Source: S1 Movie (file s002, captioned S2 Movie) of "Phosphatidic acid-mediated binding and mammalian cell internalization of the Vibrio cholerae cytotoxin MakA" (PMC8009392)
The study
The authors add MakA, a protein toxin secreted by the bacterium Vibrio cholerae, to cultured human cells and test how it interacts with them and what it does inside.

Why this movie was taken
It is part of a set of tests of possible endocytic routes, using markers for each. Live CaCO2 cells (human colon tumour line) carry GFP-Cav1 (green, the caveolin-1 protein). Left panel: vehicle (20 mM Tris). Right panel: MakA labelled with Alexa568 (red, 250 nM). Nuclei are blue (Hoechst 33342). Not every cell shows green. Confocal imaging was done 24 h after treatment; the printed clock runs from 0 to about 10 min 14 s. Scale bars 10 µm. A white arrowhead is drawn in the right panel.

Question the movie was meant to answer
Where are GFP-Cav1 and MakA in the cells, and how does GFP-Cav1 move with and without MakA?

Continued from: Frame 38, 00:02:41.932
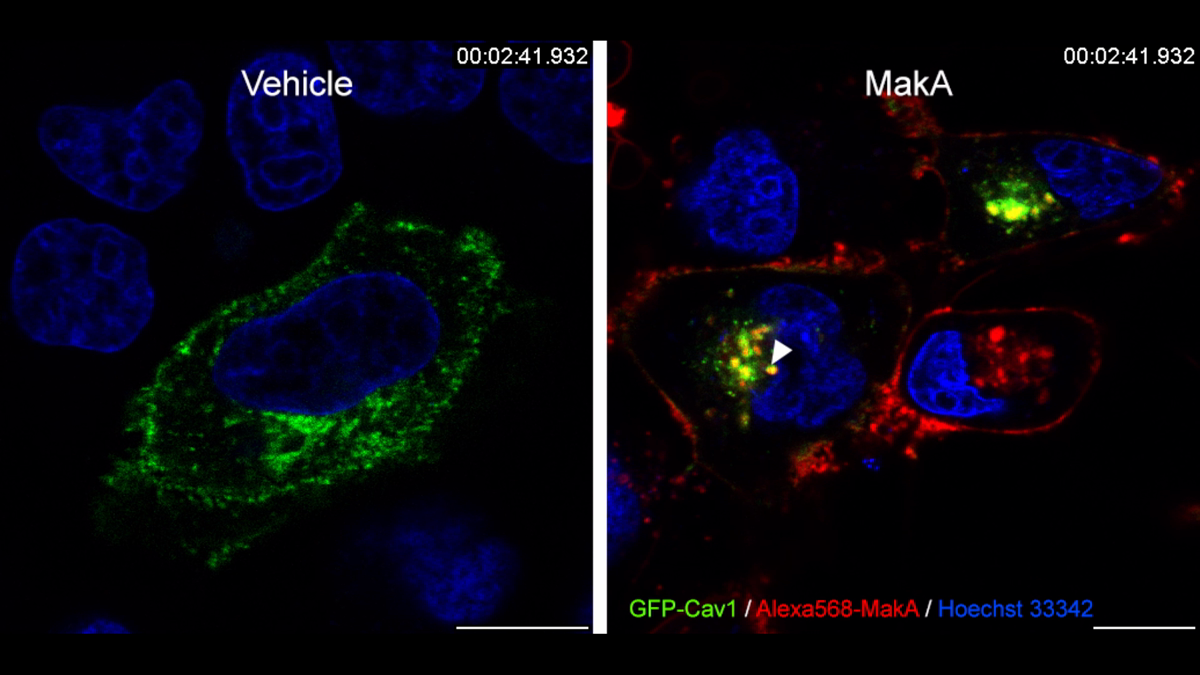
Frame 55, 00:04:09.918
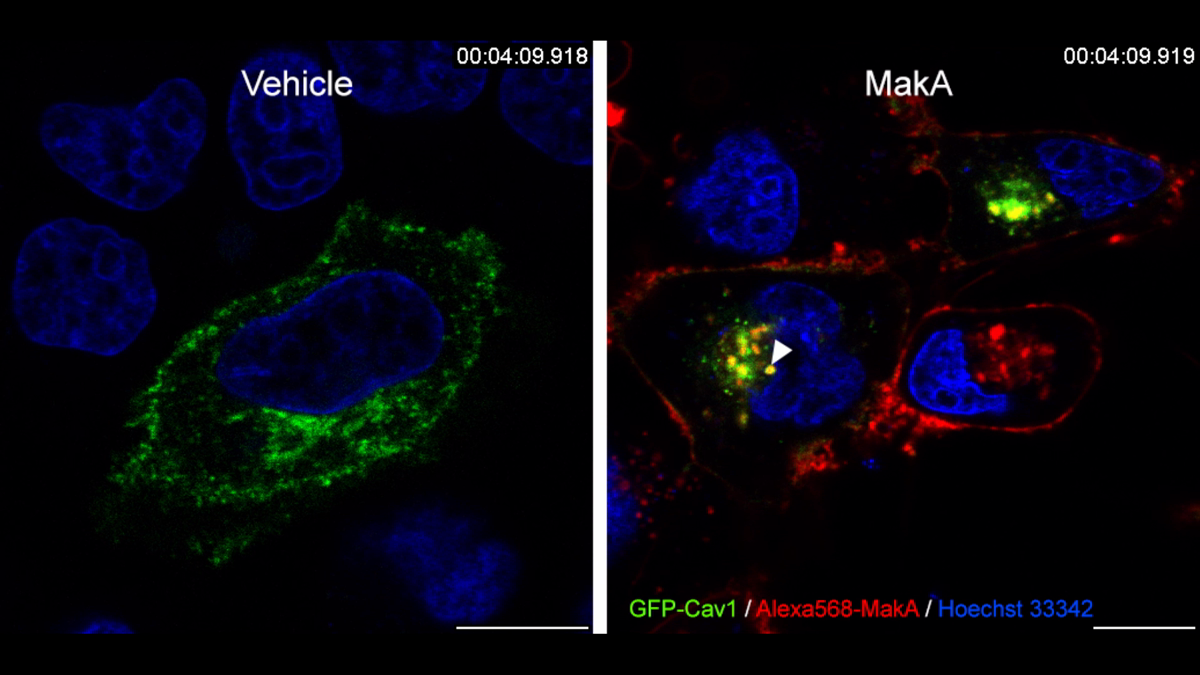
Caveolin-1 in the vehicle cell keeps its stable territories for another 88 s while the membranes inside them turn over. The juxtanuclear patch is still seated against the nucleus, but the dark gap framed by its curved strand has narrowed and the strand merges into a denser meshwork. The anchor therefore persists longer than any particular arrangement of the probable Golgi or recycling-endosome membranes. Cytoplasmic spots are rearranged again, as expected of moving carriers. Beads along the upper rim show a new pattern but stay about as dim as before, and the faded lower fringe does not recover, so no momentary focus slip explains that dimming; slow focus drift, margin retraction and bleaching remain possible.

In the MakA-treated cells, the arrowhead compartment shifts by only a fraction of a micrometre and still carries both proteins. Both mixed clusters change locally without dispersing, consistent with confined jostling of large endolysosomes rather than complete immobility. MakA bodies in the neighbour without visible GFP-Cav1 also shift slightly within their cluster, so this confinement does not depend on tagged caveolin.

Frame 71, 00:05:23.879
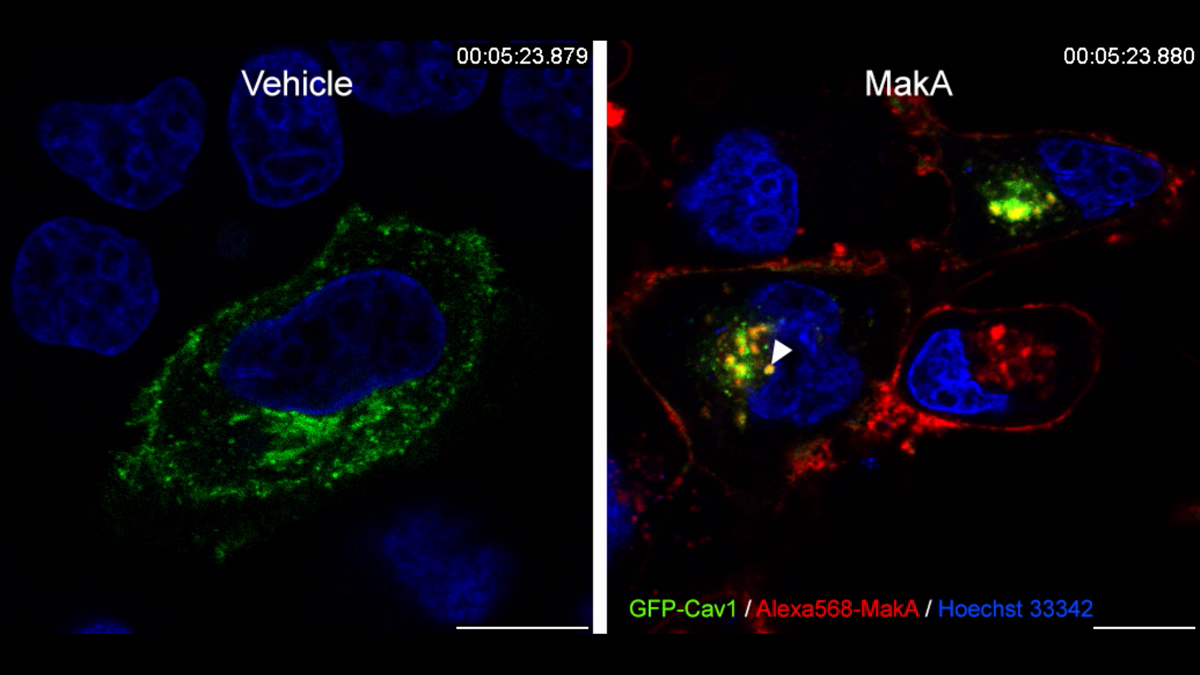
The vehicle cell's juxtanuclear caveolin pool stays anchored against the nucleus for another 74 s while its membranes change arrangement. The gap framed by the curved strand is open early in the interval, then fills with dense, roughly parallel streaks. The separate streak beside the patch, 1–2 µm long, persists in place; it has been visible there since about 40 s. These elongated forms suit Golgi ribbon or recycling tubules better than round vesicles, and the streak outlasts most small spots by minutes. The thin lower fringe of the cell loses another third or more of its GFP-Cav1 while the pool stays nearly as bright. Neighbouring nuclei show slightly altered internal outlines, so slow focus drift may contribute to both changes.

In the MakA-treated cells, both mixed clusters keep their arrangement. The arrowhead body stays beside the nucleus with both proteins, though its GFP-Cav1 falls about 13% while its MakA barely changes. Caveolin might be leaving or being degraded there, but bleaching or focus are equally possible. Acid quenching would require GFP inside the lumen, since both ends of caveolin-1 normally face the cytoplasm (PMC7563503). Slow, confined endolysosomes remain the best reading.

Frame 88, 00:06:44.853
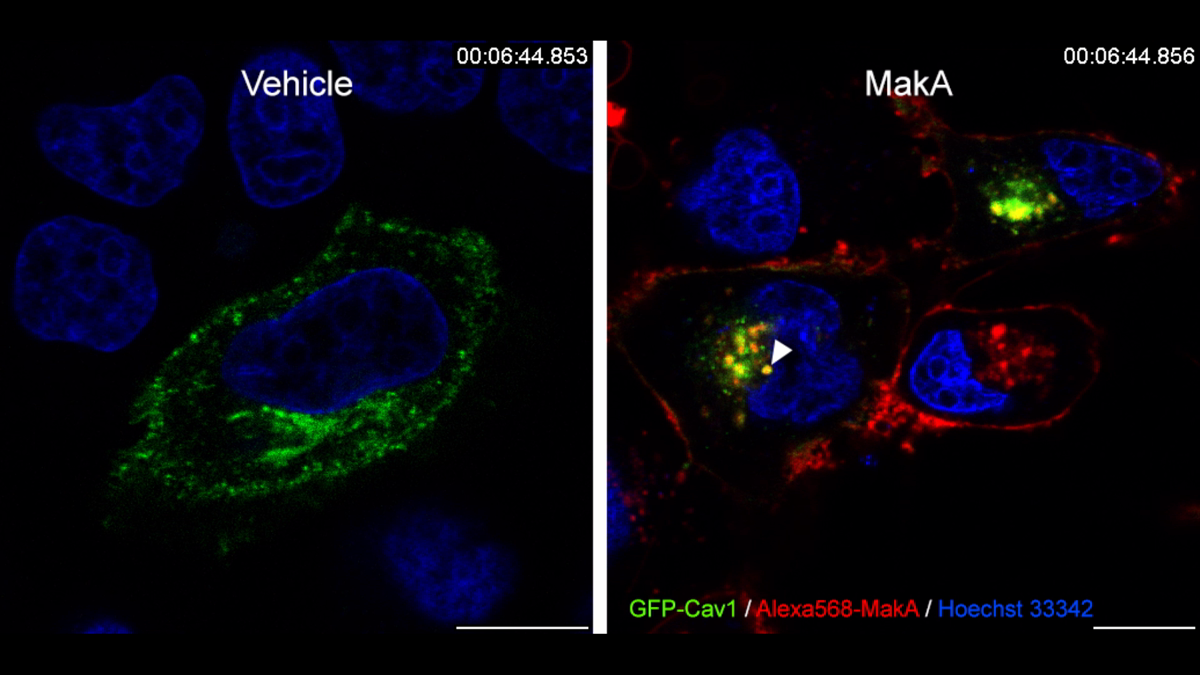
The vehicle cell's juxtanuclear caveolin pool again changes shape without leaving its seat. Its parallel streaks first merge into a compact mass, then separate into a forked structure, with one arm against the nucleus and another reaching into the cytoplasm around a dark cleft. The detached streak beside the patch stays visible throughout this 81 s interval, changing slightly in length and angle. It is therefore probably a lasting Golgi or recycling-endosome element, perhaps connected outside the optical section, rather than a passing carrier. Small cytoplasmic spots rearrange while the surface rim persists, as expected of anchored caveolae alongside mobile carriers.

In the MakA-treated cells, both mixed clusters keep their positions with only local changes. GFP-Cav1 in the arrowhead body holds level relative to MakA over this interval but stays below its starting ratio. Since time zero, GFP has faded by about a fifth across its whole cluster and by more across the vehicle cell, so bleaching, with some focus drift, is a simpler cause than caveolin being degraded in this one body. Both proteins remain together in a slow, probably endolysosomal compartment, though persistence does not reveal how either entered.

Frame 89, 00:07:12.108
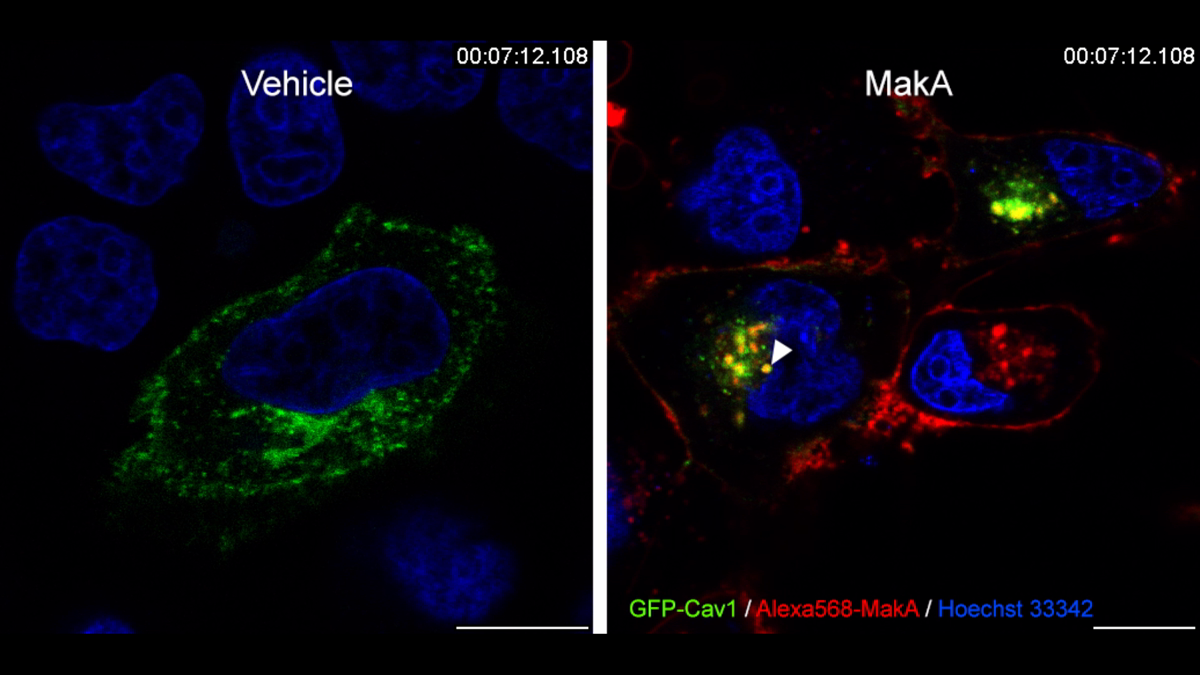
The vehicle cell's juxtanuclear caveolin pool holds one recognisable shape for 27 s: the fork still has one arm against the nucleus and another reaching into the cytoplasm. The outer arm becomes blockier, the cleft partly fills near the fork's base, and the detached streak stays within about half a micrometre of its place but looks shorter. These probable Golgi or recycling membranes therefore seem to deform in place over tens of seconds, more slowly than the small spots around them, which again form a new pattern. Beads along the upper surface rim are less distinct while the rim itself persists; this has reversed before, so it is not evidence that caveolae are leaving.

In the MakA-treated cells, both Cav1–MakA clusters and the arrowhead body stay put with only fine local changes. Because the vehicle's large structures also kept their places this time, the interval adds little to the case for toxin-slowed caveolin. The firmer difference remains where caveolin sits.

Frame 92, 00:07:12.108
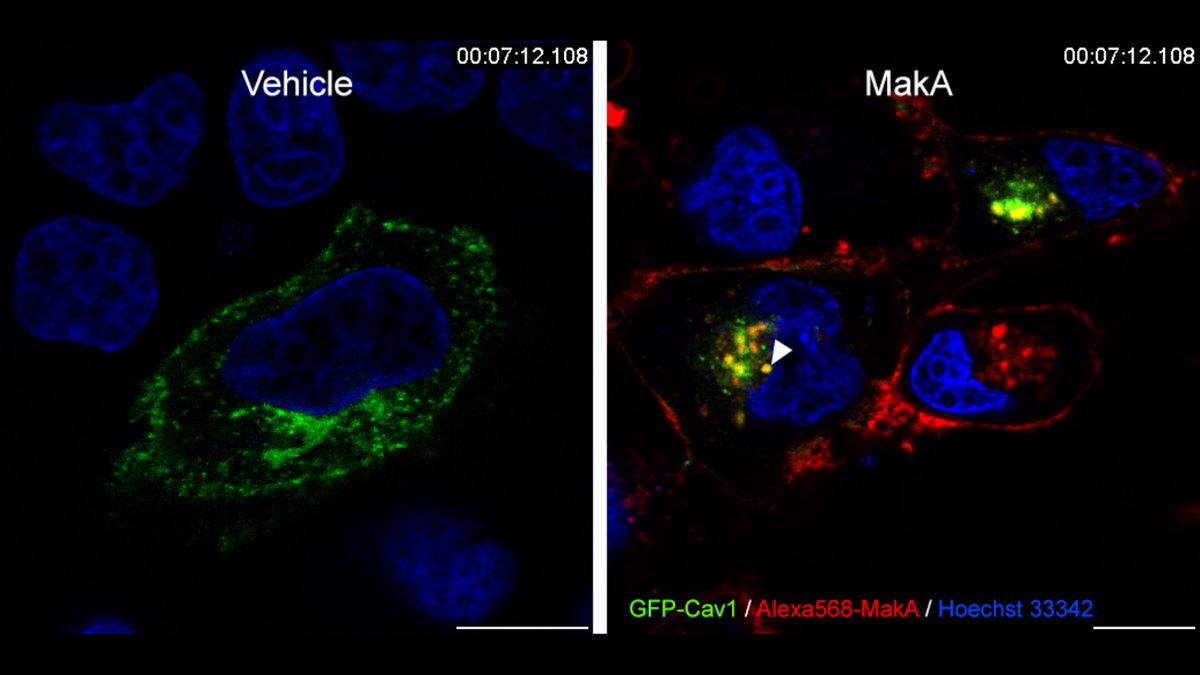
No biological time has passed: the clock still reads 7 min 12.1 s, and neither the vehicle cell's forked caveolin pool nor the treated cells' Cav1–MakA clusters have changed. This is not evidence of slowed caveolin.

The held instant does show that the internal compartments share an address. In both treated GFP-Cav1 cells, and in the neighbour with MakA but no visible GFP-Cav1, they gather on one side of the nucleus, as the vehicle's densest caveolin pool does. In many cells, dynein carries late endosomes and lysosomes along microtubules to the centrosome, beside which the Golgi also sits. Ordinary inward transport could therefore bring MakA and caveolin together here without shared entry. This is a guess, since neither centrosome nor microtubules are labelled. The neighbour's nucleus is concave toward its MakA bodies, so crowded compartments may press on it, but an already indented nucleus could simply hold them.

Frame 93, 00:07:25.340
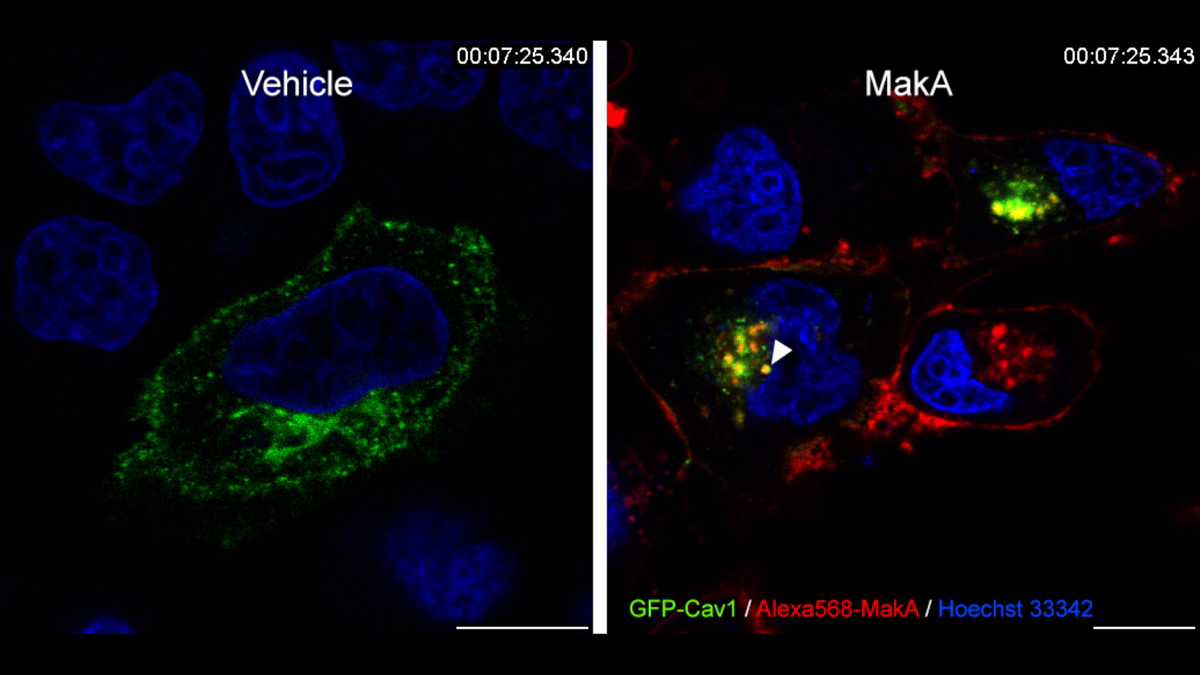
The vehicle cell's juxtanuclear caveolin pool holds its fork for another 13 s while the connections around it change. A short bridge now nearly closes the outer end of the cleft, turning it into a small loop. A thin strand, roughly 2 µm long, also runs from the fork's base toward the spots on the other side of the pool. The streak beside the patch has not moved, but it now looks almost joined to the nuclear arm, which modestly supports the earlier guess that it belongs to the same network. Golgi or recycling-endosome tubules are probably extending and touching from a fixed anchor, although tubules tilting into the optical section would look similar. Small spots elsewhere form a new pattern inside a persisting surface rim.

In the MakA-treated cells, both Cav1–MakA clusters and the arrowhead body are almost unchanged. Over the same 13 s the vehicle pool remodels visibly, so the contrast in internal remodelling returns, but with the same few cells and with bright, compact bodies that could conceal exchange.

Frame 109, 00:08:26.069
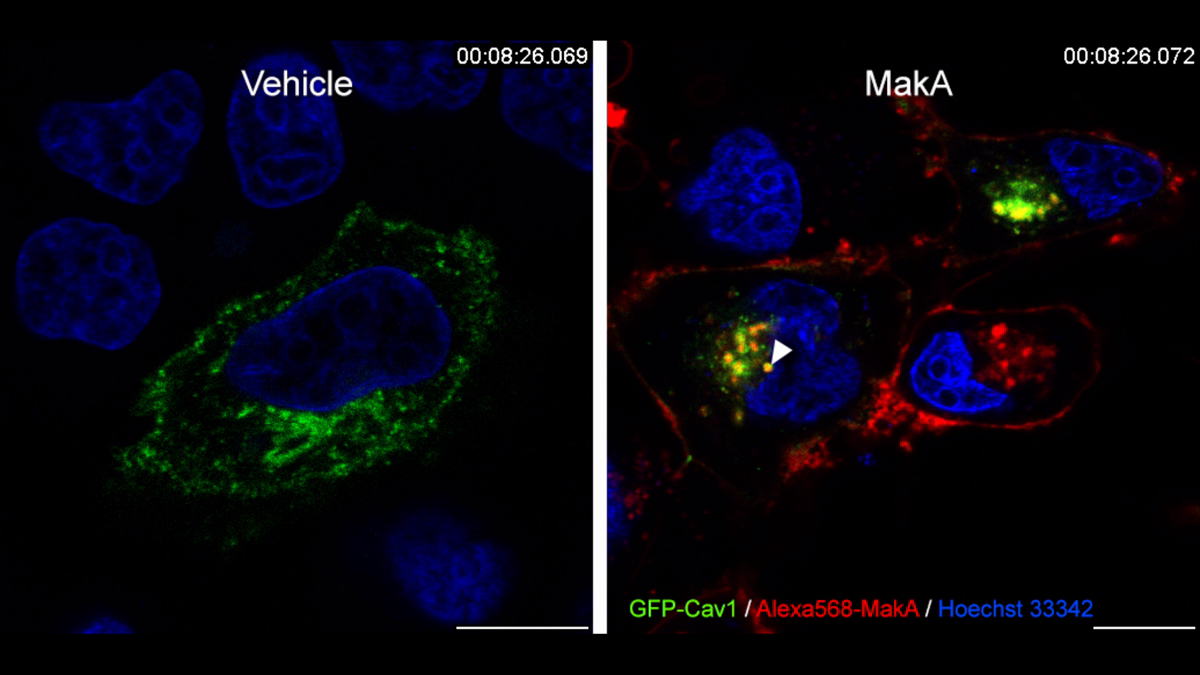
The vehicle cell's juxtanuclear caveolin pool rebuilds its links within a minute without leaving its seat. Its fork first becomes blockier, then reopens by about 8 min 13 s as a bent strand around a dark cleft. Over the last 13 s it tightens into a narrow hairpin of two nearly parallel arms, the outer one about 4 µm long. The bridge across the cleft and the thin strand from the fork's base are no longer distinct, so these were probably brief contacts between Golgi or recycling tubules, or tubules crossing the optical section. The streak beside the patch persists but looks separate again, weakening the idea that it had joined the network. Small spots have rearranged inside a persisting surface rim.

In the MakA-treated cells, both Cav1–MakA clusters and the arrowhead body keep their places and mixed content for the full minute, with only fine changes. This again fits retention in slow endolysosomes, but large MakA bodies in the neighbour without visible GFP-Cav1 stay equally confined.

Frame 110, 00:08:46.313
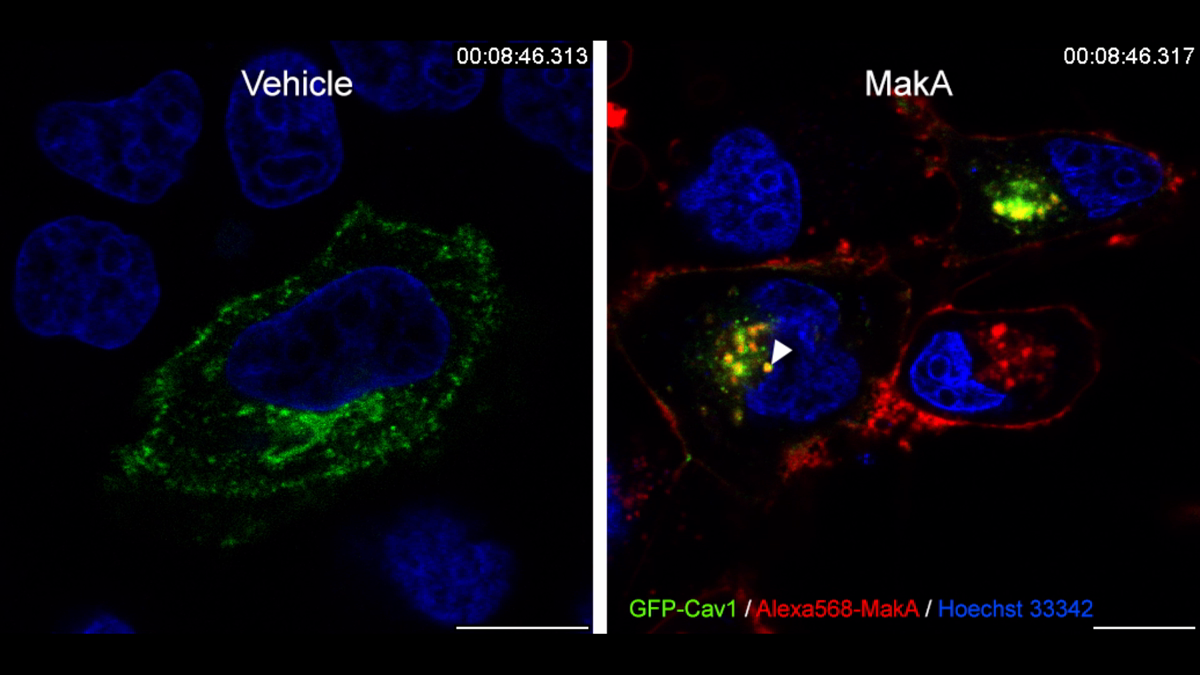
The vehicle cell's juxtanuclear caveolin pool opens its hairpin within 20 s, while both the site against the nucleus and the overall direction of the outer arm persist. The outer arm is now a single slimmer strand, roughly 4 µm long, with a bright free end. The arm nearer the nucleus has spread into a diffuse patch, and the pool's other lobe is more compact and looks continuous with the strand's base along the nuclear edge. Probable Golgi or recycling tubules may be separating and shifting around a shared root, although a small focus change could also separate overlapping arms. The streak beside the patch persists. The surface rim keeps its course as its beads and the nearby cytoplasmic spots rearrange.

In the MakA-treated cells, both Cav1–MakA clusters and the arrowhead body hold position with only fine changes. The contrast in internal remodelling therefore recurs over a matched interval, but large bodies are still being compared with a flexible tubular network, so a direct toxin effect on caveolin motion remains unproven.

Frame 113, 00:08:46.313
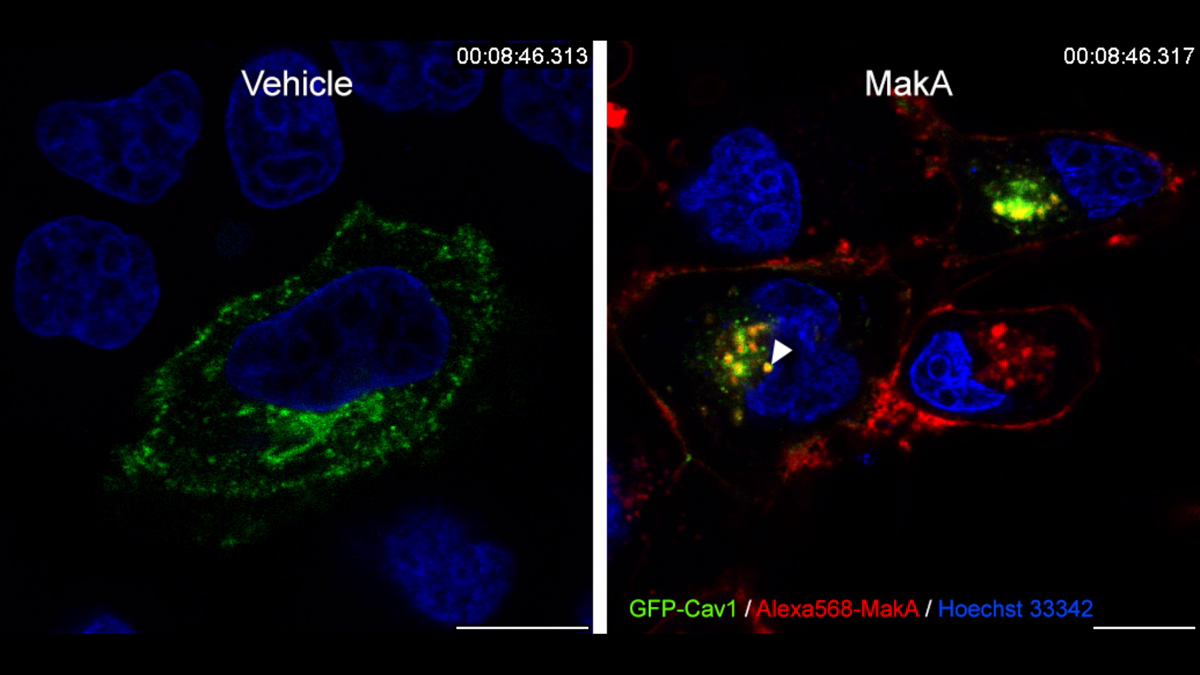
No biological time has passed: the clock still reads 8 min 46.3 s, and neither the vehicle cell's caveolin strand and surface rim nor the treated cells' Cav1–MakA clusters have changed. This stillness is not evidence of slowed caveolin.

The held instant does show that caveolin is reduced at the surface of the arrowhead cell but not absent. A small GFP-Cav1 spot sits on its lower plasma membrane where MakA is thin, and faint GFP-Cav1 accompanies MakA along parts of its upper edge. Some caveolin can therefore still reach or remain at the surface after 24 h of toxin, so delivery is probably not fully blocked. The internal bias could come from increased uptake, poorer recycling or retention in endolysosomes. It could also reflect differences in expression between cells or in the height of the optical section, since each cell was recorded only after treatment.

